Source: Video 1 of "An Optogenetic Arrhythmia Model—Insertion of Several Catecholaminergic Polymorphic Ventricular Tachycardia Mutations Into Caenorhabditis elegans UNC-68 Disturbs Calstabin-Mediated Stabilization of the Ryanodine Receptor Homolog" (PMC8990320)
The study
The authors insert mutations linked to a human inherited heart arrhythmia (CPVT) into the Caenorhabditis elegans ryanodine receptor gene unc-68 and calsequestrin gene csq-1, and use the pharynx, the worm's rhythmically active muscular feeding pump, as a model organ.

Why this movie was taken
It is the control recording for spontaneous pumping without light pacing. It shows a young adult of strain ZX1662, with wild-type unc-68 and csq-1, which carries channelrhodopsin-2 tagged with mCherry in pharyngeal muscle. The animal moves freely on an agar dish seeded with E. coli OP50-1; the dish was moved by hand to keep the worm in view. Single panel, colour video from a consumer camera; no fluorescent marker is being read out. In this assay, pumps were counted by eye over 20 s as movements of the grinder, which lies in the terminal bulb of the pharynx. No scale bar, clock or frame interval is given.

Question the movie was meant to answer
Does the pharynx pump on food in this control strain, and at what rate?

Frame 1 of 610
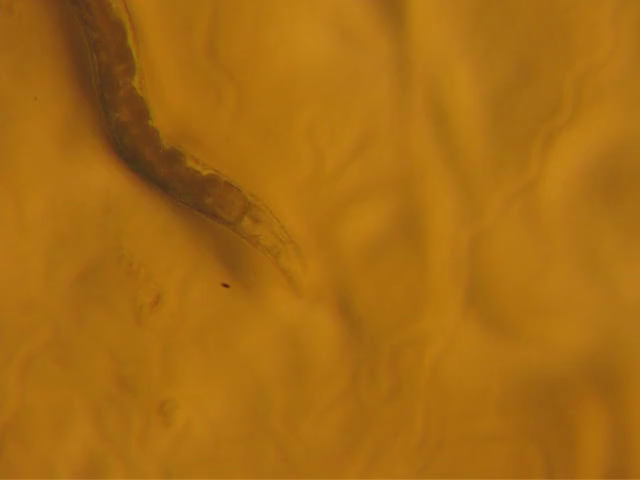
The pharynx is a tube of electrically coupled muscle that works much like a small heart. Its corpus draws in bacteria, its isthmus passes them back by peristalsis, and the grinder in its terminal bulb crushes them before they enter the intestine. In other work, MC neurons pace the pumps with acetylcholine, M3 neurons shorten them with glutamate, and food raises the rate to roughly 4 pumps per second through serotonin. Each action potential admits calcium through voltage-gated channels. UNC-68 can add calcium released from the sarcoplasmic reticulum, where CSQ-1 binds and buffers the store. CPVT mutations disturb that release, so this strain, wild-type for both genes, sets the baseline rhythm without light pacing.

The worm lies in a shallow body bend on the food-seeded agar. Its gut granules and contents probably make the intestine dark, and this dark tissue ends bluntly at a clear, tapering region that is most likely the head. A small dark patch just in front of the intestine may be the grinder, where the terminal bulb should sit, but bulb outlines and mouth are too soft to confirm this. One frame cannot show whether the pharynx is contracting; repeated grinder movement must establish pumping, and a rate will also need a reliable time base.

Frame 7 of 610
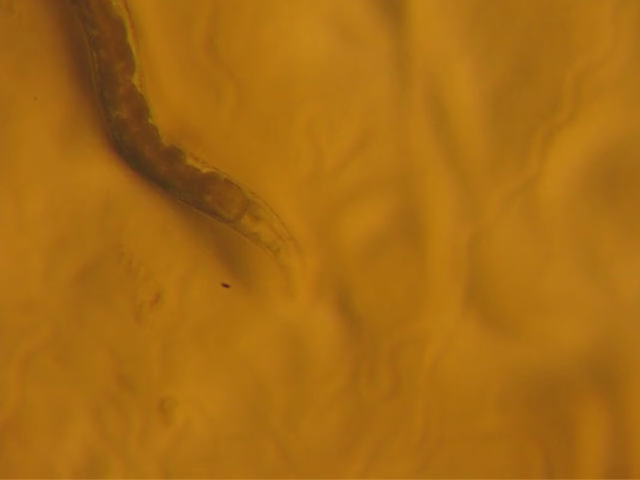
The worm is bending its front end while the trunk stays put, which fits a small exploratory head movement on food. The clear tip curls further to one side over these few frames, while the front of the intestine and the agar texture shift together by only a small fraction of a body width near the end. The dish therefore begins to slip slightly, but that slip is far too small and too uniform to bend the tip. Body-wall muscle in the head probably shortened on the inner side of the curve and relaxed opposite. In other work, motor neurons such as the RMDs drive such head bends separately from trunk undulation. Tip movement without trunk travel modestly supports the head reading, though the blurred, tapering end does not rule out the tail.

This bend is not a pump, which is made by pharyngeal muscle inside the body. The possible grinder stays beside the front of the intestine, and its slight change in contrast shows no clear pull and return. No pump can be counted yet, but these few frames cannot show that the pharynx is quiet.

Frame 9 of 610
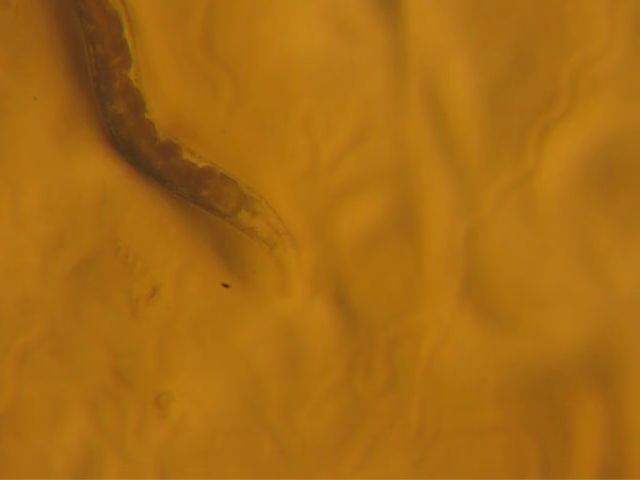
The worm holds its head bend over this interval. Its trunk, the front of the intestine and the clear tip shift together by a small amount, and nearby texture on the agar shifts the same way. This displacement is therefore the dish being moved, with no new body-wall contraction needed to explain it. The sharp dark speck does not follow the agar, so it lies in the optics and says nothing about the worm.

The possible grinder and pale tissue just ahead of the intestine look slightly different, but they travel with the body and show no separate pull and return. A pump would move the grinder relative to the intestine and body wall as terminal-bulb muscle contracts and relaxes. None is resolved here, and two frame steps are too few to show a rhythm, so this says nothing yet about whether the pharynx is active.

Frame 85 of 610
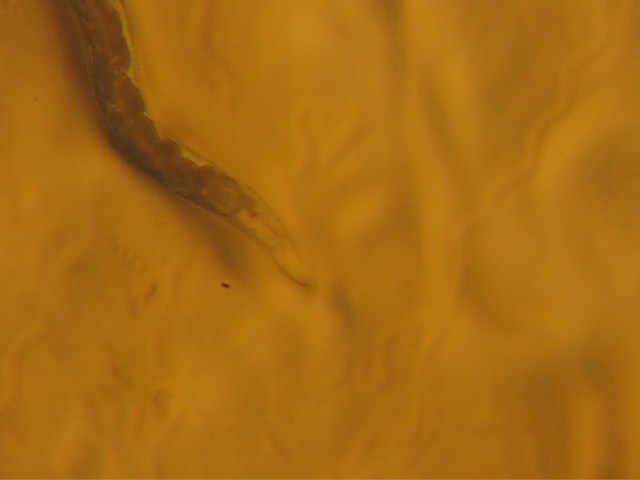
The pharynx is pumping. The small dark patch just ahead of the intestine shifts a little toward the intestine and back, about once every 5.5 frames, making close to 14 strokes in this interval. Each shift is only about one-twentieth of the body width, and the intestine, body wall and agar show no matching rhythm. Terminal-bulb muscle pulling on the grinder's cuticle plates explains this well, since in other work contraction of that muscle rotates the plates (PMC7239488). The patch is therefore very probably the grinder, and the clear end the head.

At the same time the worm swings its head back and forth while its trunk stays almost still. The end straightens out of the earlier bend, curls back to the same side, then extends again, with its tip turned slightly outward. Body-wall muscle near the tip must drive this, because the agar barely moves. The pump strokes come several times faster than the swings and persist through both head positions, so feeding and head steering run as separate motor programs. The stroke spacing is known only in frames, so the rate per second depends on the camera's frame rate.

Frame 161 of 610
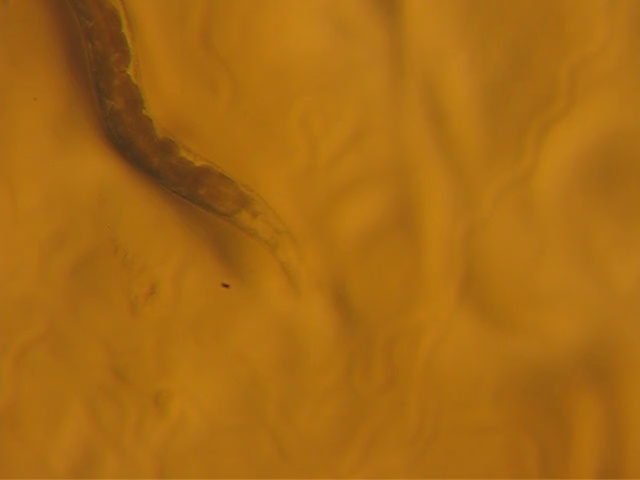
The grinder keeps its steady beat, close to 14 strokes in this interval at one per about 5.4 frames, so pumping neither speeds up nor pauses. Each stroke is again a small shift toward the intestine and back, confined to the terminal bulb. This regularity suits an action potential firing for each pump, as known from other work, although the movie shows only movement and not voltage or calcium.

The worm keeps swinging its head while the trunk stays anchored in the same bend, which fits local feeding more than travel. The tip bends inward, turns outward, bends briefly inward again, stays outward for a while, and ends curled inward. The agar and the front of the intestine hardly move, so alternating body-wall muscle contraction near the tip best explains the swings. Staying in place on bacteria resembles the dwelling state described on food in other work, though this interval is too short to identify it. The grinder also blends into the front of the intestine during some inward curls, which tilt could cause, but the strokes are much faster than the bends and do not depend on them.

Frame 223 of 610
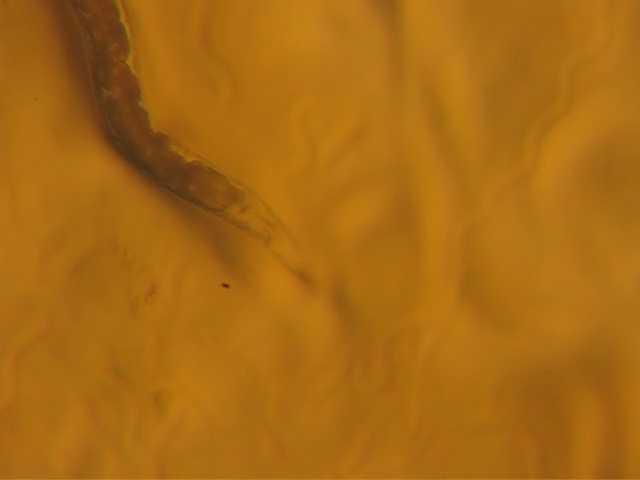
Pumping continues unchanged, with about 11 or 12 grinder strokes at one per roughly 5.4 frames. The grinder alternates between a compact dark spot and a wider, fainter mark as it shifts toward the intestine and back, as plates would when terminal-bulb muscle turns and releases them. That change recurs within a few frames and stays inside the bulb, so body roll or focus cannot account for it.

The worm sweeps its head sideways in nearly the same place. The tip uncurls from its inward bend, swings outward, turns partly inward twice more and ends outward. Local body-wall muscle probably drives these swings. The front of the intestine and the grinder both end about a third of a body width farther back while the agar stays put, so the worm has shortened a little or eased backward. The pump rhythm holds through this shift, as expected if pharyngeal muscle has its own drivers apart from the body-wall motor circuit.

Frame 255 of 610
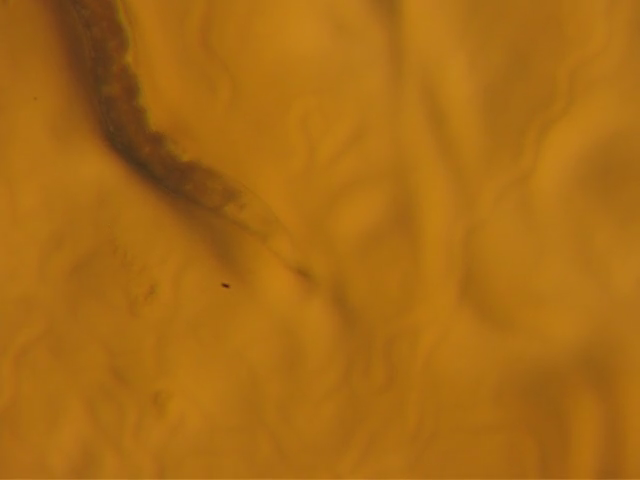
The pharynx goes on pumping while the worm rests its trunk, with five or six grinder strokes in this short interval at about the earlier spacing. With so few cycles the rate here is less certain, but nothing suggests a pause. The grinder stays a small dark patch just ahead of the intestine and shifts toward it and back.

The trunk stays anchored and the tip makes only small movements. It starts turned outward, straightens and becomes indistinct as it shifts or tilts, and ends outward again close to where it began. The front of the intestine hardly moves, so the slight shortening or backing noted earlier does not continue. Low-amplitude body-wall contractions near the tip probably suffice, and staying in place keeps a feeding worm among bacteria. In the last frames the whole body and the agar blur together, which is a change of focus and ends the clear view of the strokes.

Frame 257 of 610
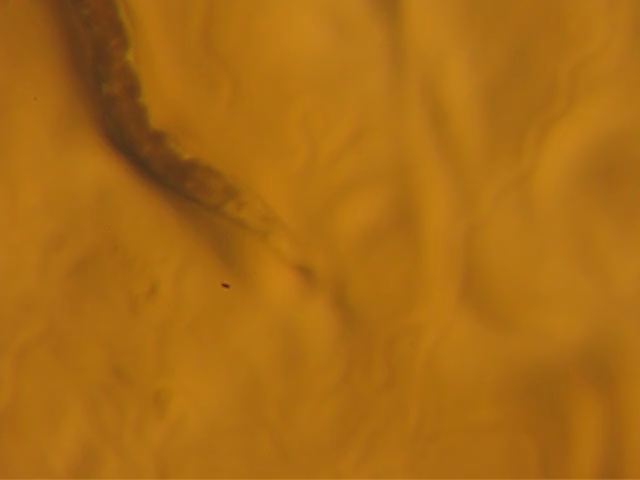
The worm stays put over these two frame steps. Its intestine and trunk bend hold their positions, so neither travel nor a new head swing is evident. The body edge, the agar marks and the grinder all soften together, so the focal plane has moved away from the pharynx and the drawn-in look of the outer edge needs no body-wall contraction.

The grinder persists as a fainter patch just ahead of the intestine, with pale tissue between them. A second mark farther forward was already present in sharper frames and is now only a blur; it may be part of the pharyngeal lumen or corpus. Two frame steps cover less than half of one stroke at the earlier spacing, so no pump can be counted and none is expected to show completely. The lack of a visible stroke here is a gap in the view and not evidence that the pharynx paused.

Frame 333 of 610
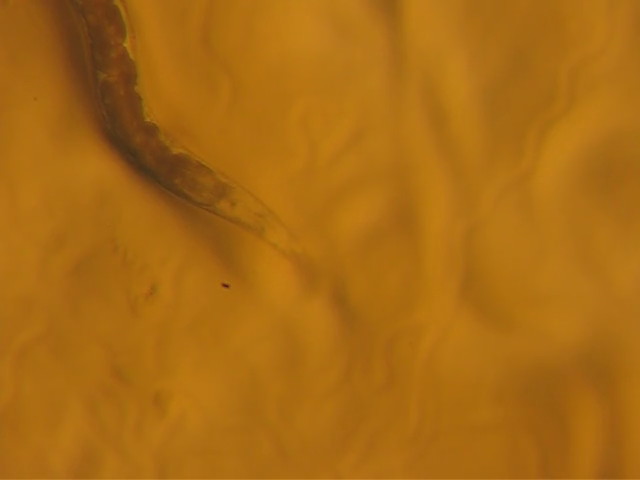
Pumping is clear again once focus returns, with about 12 grinder strokes over the well-focused part of this interval, still one per about 5.4 frames. The compact dark spot keeps nearly the same place ahead of the intestine whether the head is curled or extended, and within that place it shifts toward the intestine and back. No other mark in the body has this rhythm, so terminal-bulb muscle is the only reasonable source. The fainter mark farther forward also persists, probably as part of the pharyngeal lumen or corpus.

The worm sweeps its head again: the tip curls inward, extends, curls inward more clearly, then straightens. In the first half, the grinder and front of the intestine also draw back about a third of a body width and then creep slightly forward, against still agar, so the animal is easing along its bend rather than fully anchored. During the second inward curl the mouth end briefly becomes a sharp dark cap and then clears. The nose probably tilted through the focal plane or pushed into the surface film, which would fit probing of the lawn.

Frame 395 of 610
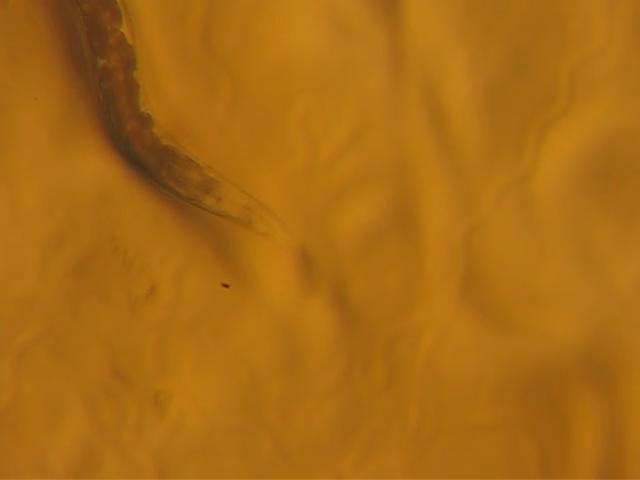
The worm now eases backward, and its pharynx keeps pumping. For roughly the first half of the interval the body holds its place. Then the grinder, the front of the intestine and the tip withdraw steadily while marks on the agar stay put, so the animal moves, not the dish. The intestine farther back slides the same way by less, which suggests that body-wall muscle shortened the front of the body as well as pulling it back along its existing bend. This is a slow, partial reversal, with the tip curving slightly inward at the end.

The grinder makes about 11 strokes, one per 5.5 to 5.6 frames, small shifts toward the intestine and back that ride on the slower backward drift. The strokes become shallower for a while before the retreat and then recover, though a slight tilt could cause that. In other work, pumping and locomotion are controlled by largely separate neurons, and a reversal this slow need not stop feeding; here the rhythm indeed carries on as the body backs.

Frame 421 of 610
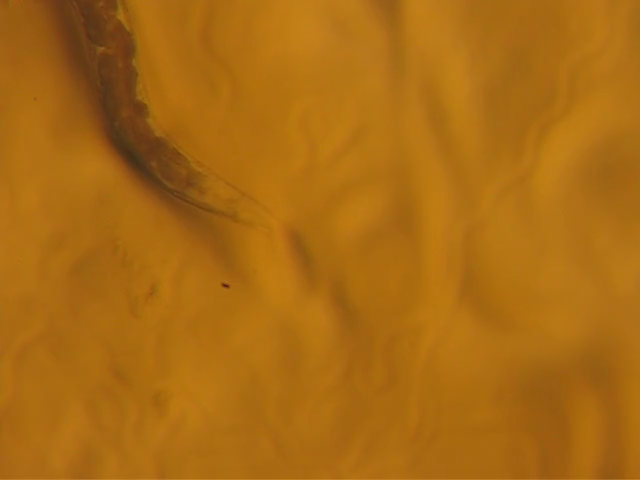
The worm continues its slow reversal, drawing the front of its body back along the existing bend. The tip and the front of the intestine retreat in small, fairly even steps while the agar marks stay in place, and intestinal lobes farther back slide the same way by somewhat less. Trunk body-wall muscle is therefore probably pulling the body back while the front shortens a little. In other work, reversals are driven by the command interneurons AVA and the A-type motor neurons, but this movie cannot show them. The tip also straightens from its slight inward curve, and a dark streak lengthens just ahead of it, probably a groove or fluid film in the lawn that the head has vacated.

Pumping persists through the reversal. The grinder moves back with the intestine, yet a quick shift toward the intestine and back recurs about every 5.5 frames on top of that drift, giving about five strokes. The count is less certain than before because the drift is large and the spot fades toward the end, as tilt or focus could cause.

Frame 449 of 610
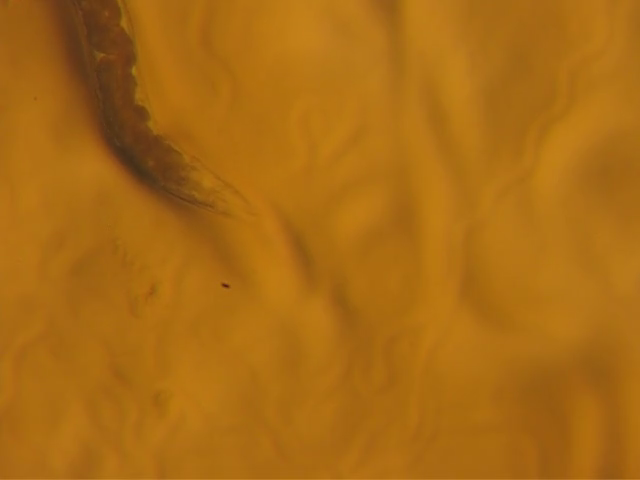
The worm brings its slow reversal to a stop and then eases forward slightly. The tip and the intestinal lobes keep retreating for roughly the first half of the interval and then slow. Near the end the lobes slide back toward the presumed head, recovering part of the distance, while the agar marks stay in place. The tip stays withdrawn, curling briefly inward before straightening, so trunk muscle is probably pushing forward while the front remains shortened. In other work, reversals end as activity shifts from the A-type toward the B-type motor neurons, which would suit this switch but cannot be seen here. So small a return could also be elastic recoil of the body.

The grinder-like spot is lost among dark streaks ahead of the intestine, probably because the shortened front has tilted or rolled and gone partly out of focus. With no landmark to follow, pumping can be neither counted nor ruled out here.

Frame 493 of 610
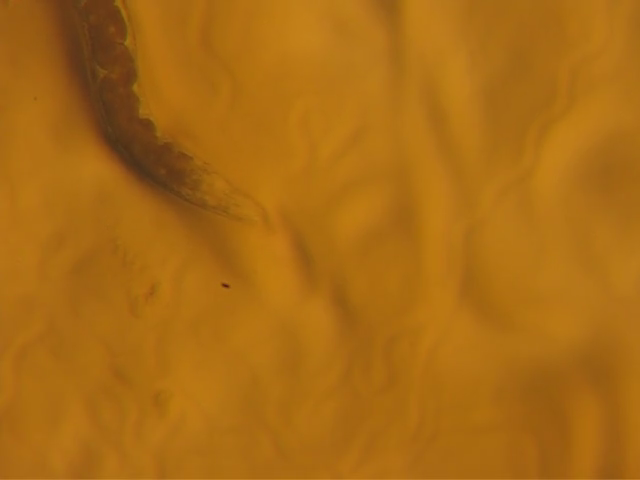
The worm keeps easing forward and re-extends its head, winning back part of the ground lost in the reversal. The intestinal lobes and a pale fleck inside the intestine slide toward the tip in small steps while the agar marks stay put. The tip lengthens with them, then draws back slightly and bends inward, to the side of its earlier inward curls. Continued advance makes active push by trunk body-wall muscle more likely than the elastic recoil I allowed earlier, and the final bend probably restarts local head sweeping.

When best focused, the extended tip is blunt and rounded, as lips around a mouth would look. This agrees with the head reading already given by the pumping grinder, and differs from the slender, whip-like tail of an adult hermaphrodite.

The tissue ahead of the intestine clears, but dark granular streaks still hide any distinct grinder, probably because the front of the body is tilted. No stroke can be followed in this interval, so whether the earlier pump rhythm continues is not shown here.

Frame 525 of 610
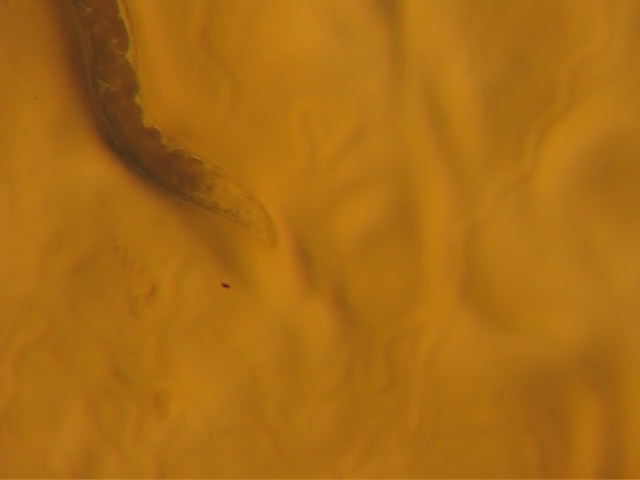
The worm creeps a little farther forward and resumes sideways head sweeps, so the withdrawal has given way to local sampling of the lawn. The pale cleft between intestinal lobes slides toward the head in small steps while the agar marks stay put, which again suggests a gentle push by trunk body-wall muscle. The tip bends away from the trunk's curve, partly straightens, and then bends the same way again in a longer, smoother arc. Head body-wall muscle on the inner side of that arc probably shortens while the opposite side relaxes, a sweep added to the slow advance.

The tissue ahead of the intestine is clearer, with a small dark patch near the intestine's front edge where the grinder would sit. It merges with neighbouring granules and shifts in contrast as the head bends, so it cannot yet serve as a landmark. No rhythm stands out there from that of the surrounding tissue, so the pumping seen before the reversal cannot be followed here, and this view cannot show whether it continues.

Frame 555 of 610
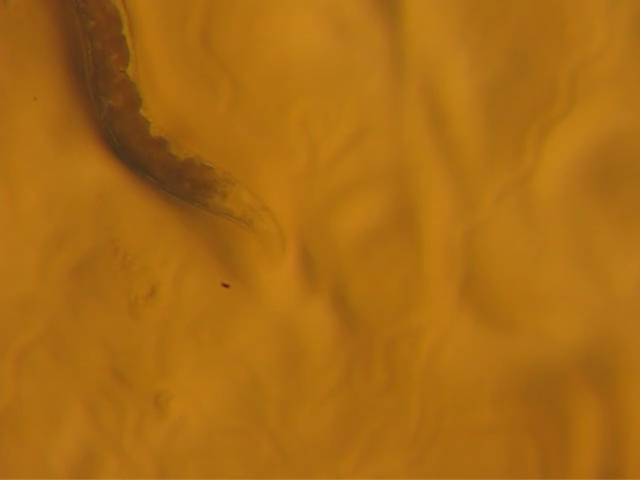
The worm completes another head sweep as it creeps slightly forward, so it is still sampling the lawn close to where its reversal ended. The tip first holds its bend away from the trunk's curve, straightens and stays extended for a while, then bends back to the same side in a broad arc. Head body-wall muscle on the inner side of that arc probably relaxes and then shortens again. The front of the intestine and the tip both end a little farther forward, mostly late in the interval, while the agar marks stay put, so trunk muscle probably adds a small push as the head bends again.

The recurved tip again looks blunt and rounded, which supports the head reading. Dark granular tissue still borders the intestine's front edge and shifts with the body and its tilt. The grinder cannot be separated from it reliably, so strokes still cannot be counted as they were before the reversal.

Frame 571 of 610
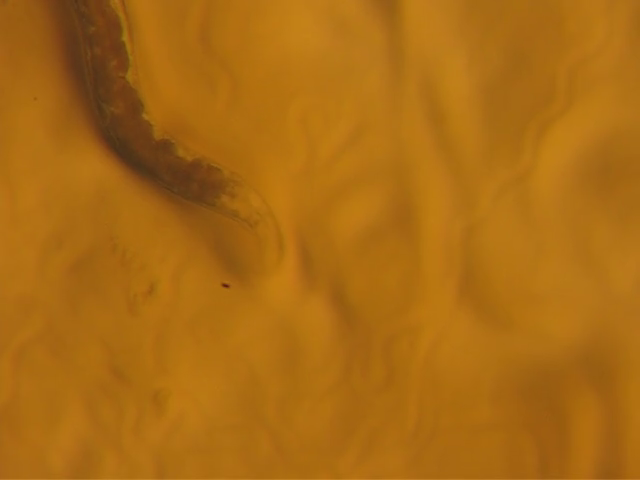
The worm deepens its head bend while its trunk adds a last small push forward. The intestinal lobes slide slightly toward the head, mostly early in the interval, and then nearly stop, with far less movement of the agar. The tip keeps curling to the same side and ends in a broader hook, so head body-wall muscle on the inner side of the arc probably stays shortened. A held head bend with so little travel suits continued sampling of the lawn near one place.

The front edge of the intestine is now better separated from the clear tissue ahead, probably through a slight roll or focus change. A dark patch just ahead of that edge sits where the grinder beat earlier, and is the likeliest grinder again. The small forked dark mark near the inner body wall lies about one body width farther forward and travels with the head; that distance suits the corpus and its lumen better than the grinder. The interval spans only about three strokes at the earlier spacing, too few to count pumps with confidence as the body is also shifting.

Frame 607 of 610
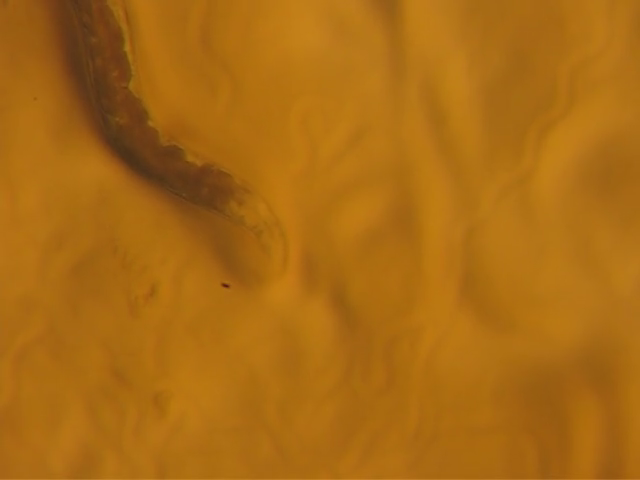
The worm completes another head sweep in almost the same place, so local sampling of the lawn continues. The tip uncurls from its hook, straightens by mid-interval, then bends back to the same side in a shallower arc. Head body-wall muscle on the inner side probably relaxes and shortens again, while its opposite partner does the reverse. The front of the intestine ends about a quarter of a body width farther forward against still agar, so trunk muscle adds a small push.

Pumping probably shows again. The dark patch just ahead of the intestine, in the grinder's place, shifts and changes shape about once every six or seven frames, more strongly than the tissue around it. Five or six strokes would fit in the interval. This is a little slower than the beat before the reversal, but with so few cycles, a weaker signal and a bending head, I would not claim that the rate changed. The mark farther forward, probably in the corpus, now lies farther from the inner wall, as head roll could cause.

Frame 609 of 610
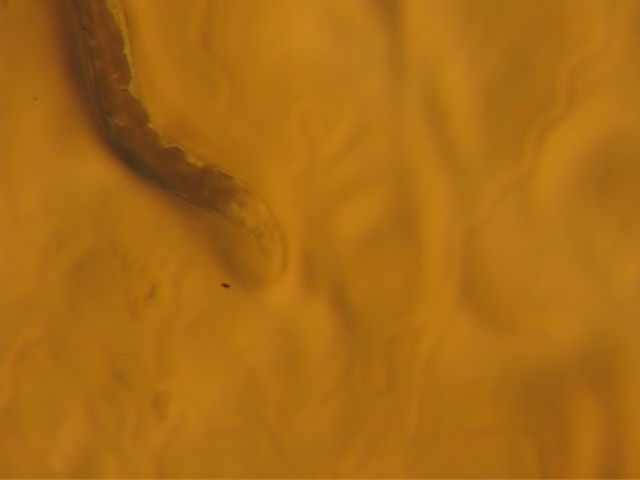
The worm holds its shallow head bend over these last two frame steps. Its trunk and intestinal lobes keep their places against the agar, so there is no new travel or head sweep, and body-wall muscle tone probably just maintains the posture.

The dark marks and pale patches ahead of the intestine, where the terminal bulb lies, lose some contrast but stay beside the intestine's front edge. Agar marks soften too, so focus or compression explains the change as well as a stroke would. Two frame steps are less than half a stroke at the earlier spacing, so this stillness is not evidence of a resting pharynx.

The recording thus ends with the worm still sampling the lawn locally. Before and during its brief reversal, the wild-type pharynx pumped steadily, about one stroke per 5.5 frames, and the beat probably reappeared near the end. With wild-type UNC-68 and CSQ-1, then, no light pacing was needed for a regular rhythm, which is the baseline this control was meant to supply.

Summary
The pharynx is a small muscular pump. In other work, motor neurons pace it, calcium entering through voltage-gated channels triggers each contraction, and UNC-68 can add calcium from a store that CSQ-1 buffers. Body-wall muscle is a separate system that places the mouth among bacteria. Both worked at once here: the grinder beat steadily while the head swept the lawn.

From about frame 11 to 419 the grinder, a dark spot just ahead of the intestine, shifted toward the intestine and back by about one-twentieth of the body width, once every 5.4 to 5.6 frames. The intestine, body wall and agar showed no such rhythm. Meanwhile the head swept sideways, and between frames 161 and 300 the front of the body eased back by roughly three-quarters of its width. From about frame 367 the worm reversed slowly until about frame 441, then crept forward and resumed head sweeps. By frame 609 the grinder region lay again about where it had been before the reversal. Still agar shows that the animal made these movements; the dish slipped mainly in frames 1–11.

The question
Yes, the pharynx pumps on food in this control strain. I estimate about 75 strokes between frames 11 and 419, with the same spacing while the worm stayed, swept its head and backed up. The beat is blurred by focus at frames 255–265. It cannot be followed from about frame 425 to 540, when the front of the body tilted, and it probably reappears near the end at a stroke per six or seven frames, on too few cycles to claim slowing. These gaps are not evidence of a silent pharynx.

The rate in seconds depends on the frame interval, which is not given. The same laboratory earlier filmed spontaneous pumping with a consumer camera and counted over 20 s (PMC5727474). If this 610-frame file covers about 20 s, at 30 frames per second, the rate is about 5.5 pumps per second, somewhat above the roughly 4 per second usual on food; at 15 frames per second it would be half that. Strokes were followed on every second frame, so a faster beat of one per about 3.1 frames would look the same. At 30 frames per second that would exceed 9 per second, which is implausibly fast, but at 15 it would be about 4.8 per second and could not be excluded. One animal cannot give the strain's mean.

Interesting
1. The pump rhythm hardly changed when the worm began to reverse (frames 367–419). Pharyngeal pacing may run independently of the backward motor circuit during slow movements. I am confident that strokes continue and less sure of the exact rate, since few cycles fall in the reversal. Simultaneous pharyngeal calcium imaging and tracking through many reversals, fast and slow, would test it.

2. During the reversal, the front of the intestine and the tip withdrew more than the intestine farther back. The front may shorten by bilateral body-wall contraction as the animal backs up. My confidence is moderate, because roll or vertical bending could foreshorten it, and the grinder did go out of view as the front tilted. Measuring midline length between fixed landmarks, alongside muscle calcium imaging, would separate these.

3. The worm reversed and then recovered its ground with no visible stimulus. This could be a spontaneous switch between backward and forward motor circuits, though touch or illumination could have prompted it. I am confident of the reversal and unsure of its cause. AVA and AVB calcium imaging, with controlled light and handling, would test this.

